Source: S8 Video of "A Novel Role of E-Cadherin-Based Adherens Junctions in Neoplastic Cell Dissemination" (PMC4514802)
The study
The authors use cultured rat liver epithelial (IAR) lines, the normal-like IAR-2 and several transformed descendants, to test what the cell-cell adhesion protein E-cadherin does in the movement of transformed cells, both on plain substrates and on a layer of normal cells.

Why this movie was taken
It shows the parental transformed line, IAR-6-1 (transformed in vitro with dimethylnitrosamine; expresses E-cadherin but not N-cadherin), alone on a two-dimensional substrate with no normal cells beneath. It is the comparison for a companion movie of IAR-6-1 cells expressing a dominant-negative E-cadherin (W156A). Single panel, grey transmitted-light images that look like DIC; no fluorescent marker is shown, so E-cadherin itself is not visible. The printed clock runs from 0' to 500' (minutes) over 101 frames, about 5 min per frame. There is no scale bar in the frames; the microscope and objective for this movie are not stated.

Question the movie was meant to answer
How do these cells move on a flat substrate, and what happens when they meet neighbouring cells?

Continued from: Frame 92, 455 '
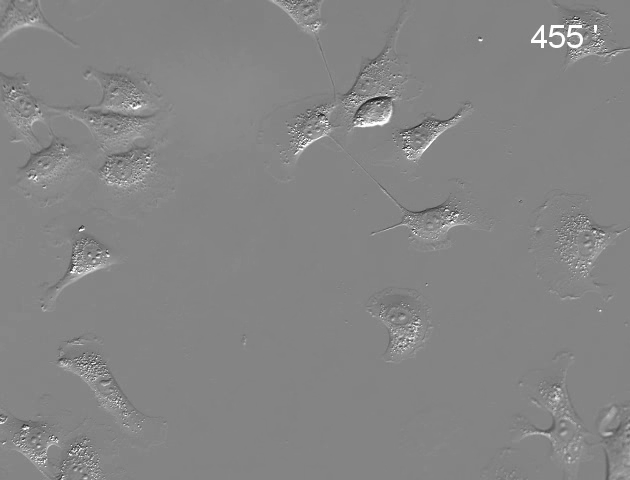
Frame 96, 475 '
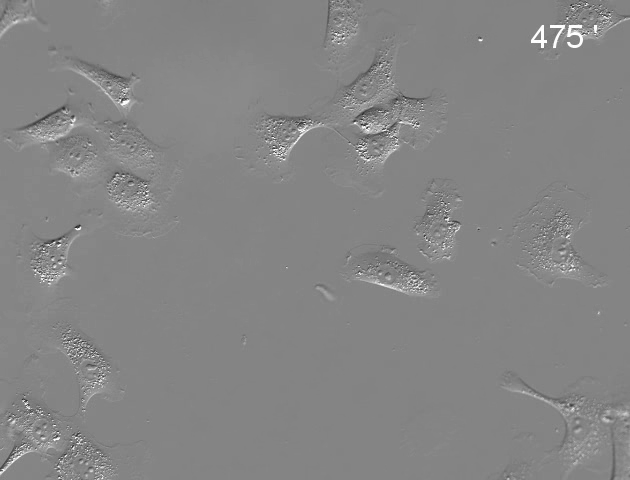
The cluster's upper cell completes mitosis, so its lemon shape was probably anaphase elongation rather than neighbours' pull. Two rounded daughters, split by a deep furrow, are present at 460', and both are flattening by 465'. The right-hand cell pulls in its tail and packs against them by 465'-470'. By 475' the outer daughter has a broad lamella on its free side, while its sister, enclosed by neighbours, remains compact, which fits contact restraint of protrusion. A midbody or E-cadherin could hold the sisters together.

The middle cell's long tether holds until 465' and is broken by 470'. The cell then spreads on the released side while its opposite process thins into a tail, which is retracted by 475'. Losing a load-bearing link probably let its polarity reset. The left cell's tether is gone by 475' too. The freed lower cell travels toward the cluster behind its lamella, with a taut, probably actomyosin-rich rear, but does not yet touch it.

The solitary lower cell reverses by 460', extending its former rear, yet its trailing end abuts the left group by 470' and is drawn into a strand by 475': attached again soon after it broke free. In a second group, toward the upper left, the upper cell narrows into a spindle and pulls away while the cells below crowd closer.

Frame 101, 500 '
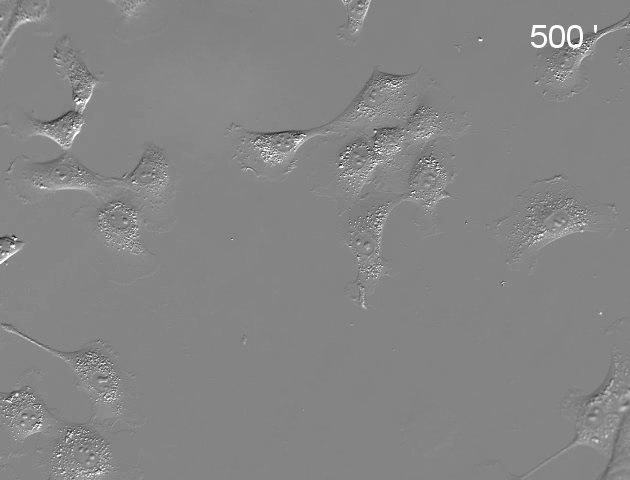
The freed cells rejoin the cluster, so losing a tether did not commit them to dispersal. The middle cell reaches toward the lower cell by 485', they link by 490', and by 500' both appear joined to the cluster, with an arched edge between them. New E-cadherin contacts under actomyosin tension would fit. The enclosed daughter stays compact until 495' but flattens by 500' while still surrounded, so contact delayed rather than prevented its spreading. Above, the left cell, whose tether had broken, comes back, lies against the cluster at 485'-490', is held by a thin strand at 495' and has parted by 500'.

The solitary lower cell stays tied to the left group by a short strand through 495', while its front narrows into a long tail and its other end spreads: it reverses even when attached. The left group's former upper cell crawls off. In the upper-left group, one neighbour stays stretched against the others until 495'; by 500' it has recoiled and joined the upper spindle, leaving a taut bridge between two cells it abutted.

At the end, these transformed cells still adhere on contact, but load-bearing links keep failing and re-forming, so no stable sheet develops and free edges stay motile.

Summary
These transformed epithelial cells crawl as individuals yet remain adhesive, so they behave as a loose network that keeps exchanging partners. Each cell extends ruffled lamellae at its free margins, while actomyosin probably tensions the concave edges and bridges between attached neighbours. At 0' the cells are sparse, and some are joined by narrow bridges; when one bridged cell rounds for mitosis, it jumps to its neighbour between 10' and 15', so the bridge bore load. Chains form by 130' and break by 170'. At 195' two cells lie flank to flank with lamellae at their free ends, and by 255' a contact has been drawn into a tether. The left pair parts by 275', rejoins by 315'-320', and fails again by 330'. The central cluster nearly encloses a gap at 385', opens into a chain by 410', and loses tethers by 450' and 470'. The freed cells rejoin by 500'. Mitotic cells round by 15', 90' and 440' and have cleaved by 40', 115' and 460', and their daughters respread; a fourth, at lower right, very probably divides between 80' and 115'. Adhesion under load is therefore repeatedly made and lost, and no stable sheet develops.

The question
IAR-6-1 cells move by extending broad lamellae and retracting their tails, with frequent changes of front and little sustained travel. The solitary lower cell, followed for 385 min, ends less than one cell length from its start. On meeting, cells usually attach, sometimes flank to flank (195'), then stay linked while their free edges protrude. Contacts stretch into tethers (255', 410'), break (330', 450', 470') and often re-form (315'-320', 500'). Two encounters of the solitary cell (315'-320' and 340'-350') resembled contact inhibition, but it also reversed without visible contact, and from 395' it stayed beside the group it met.

The movie answers the descriptive question clearly. It answers the mechanism only partly, because E-cadherin is unseen. In the frames sampled from the companion W156A movie, most cells stay separate, with no comparable tethered network, and normal IAR-2 cells stay in one cohesive island. This fits a need for working E-cadherin in the links. In neural crest cells, E-cadherin suppresses contact inhibition, and the switch to N-cadherin brings it on [PMC4552721], so staying attached suits cells with E- but not N-cadherin. Speed, persistence and contact lifetime were not compared between lines.

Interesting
1. The solitary lower cell repeatedly swaps front and rear without visible contact (165', 195', 255', 290'). Its polarity may be intrinsically unstable. I am confident of the reversals in this one cell, but not of their cause or generality. Tracking many isolated cells with Rac/Rho activity sensors, with and without mild myosin inhibition, would test this.

2. Contact width does not predict lifetime: a broad arched contact fails by 385', while the middle cell's link to the lower cell narrows to a thin tether and lasts from about 300' to 445'. The upper cell's contact with a cell above, made by 375', persists through its mitosis and on in its daughters' place to 500'. Load, or how adhesion is coupled to actin, may matter more than area. Confidence is moderate, because overlap can mimic a junction. Tagged E-cadherin with a tension sensor, plus laser cutting of tethers, would test it.

3. Of the sisters born at about 460', the outer one has a broad lamella by 475', whereas the enclosed one stays compact until 495'. Neighbours may delay respreading through contact signalling or lack of space. Confidence is low, from one pair. Comparing enclosed and free daughters, with W156A expression and micropatterned confinement, could separate these causes.

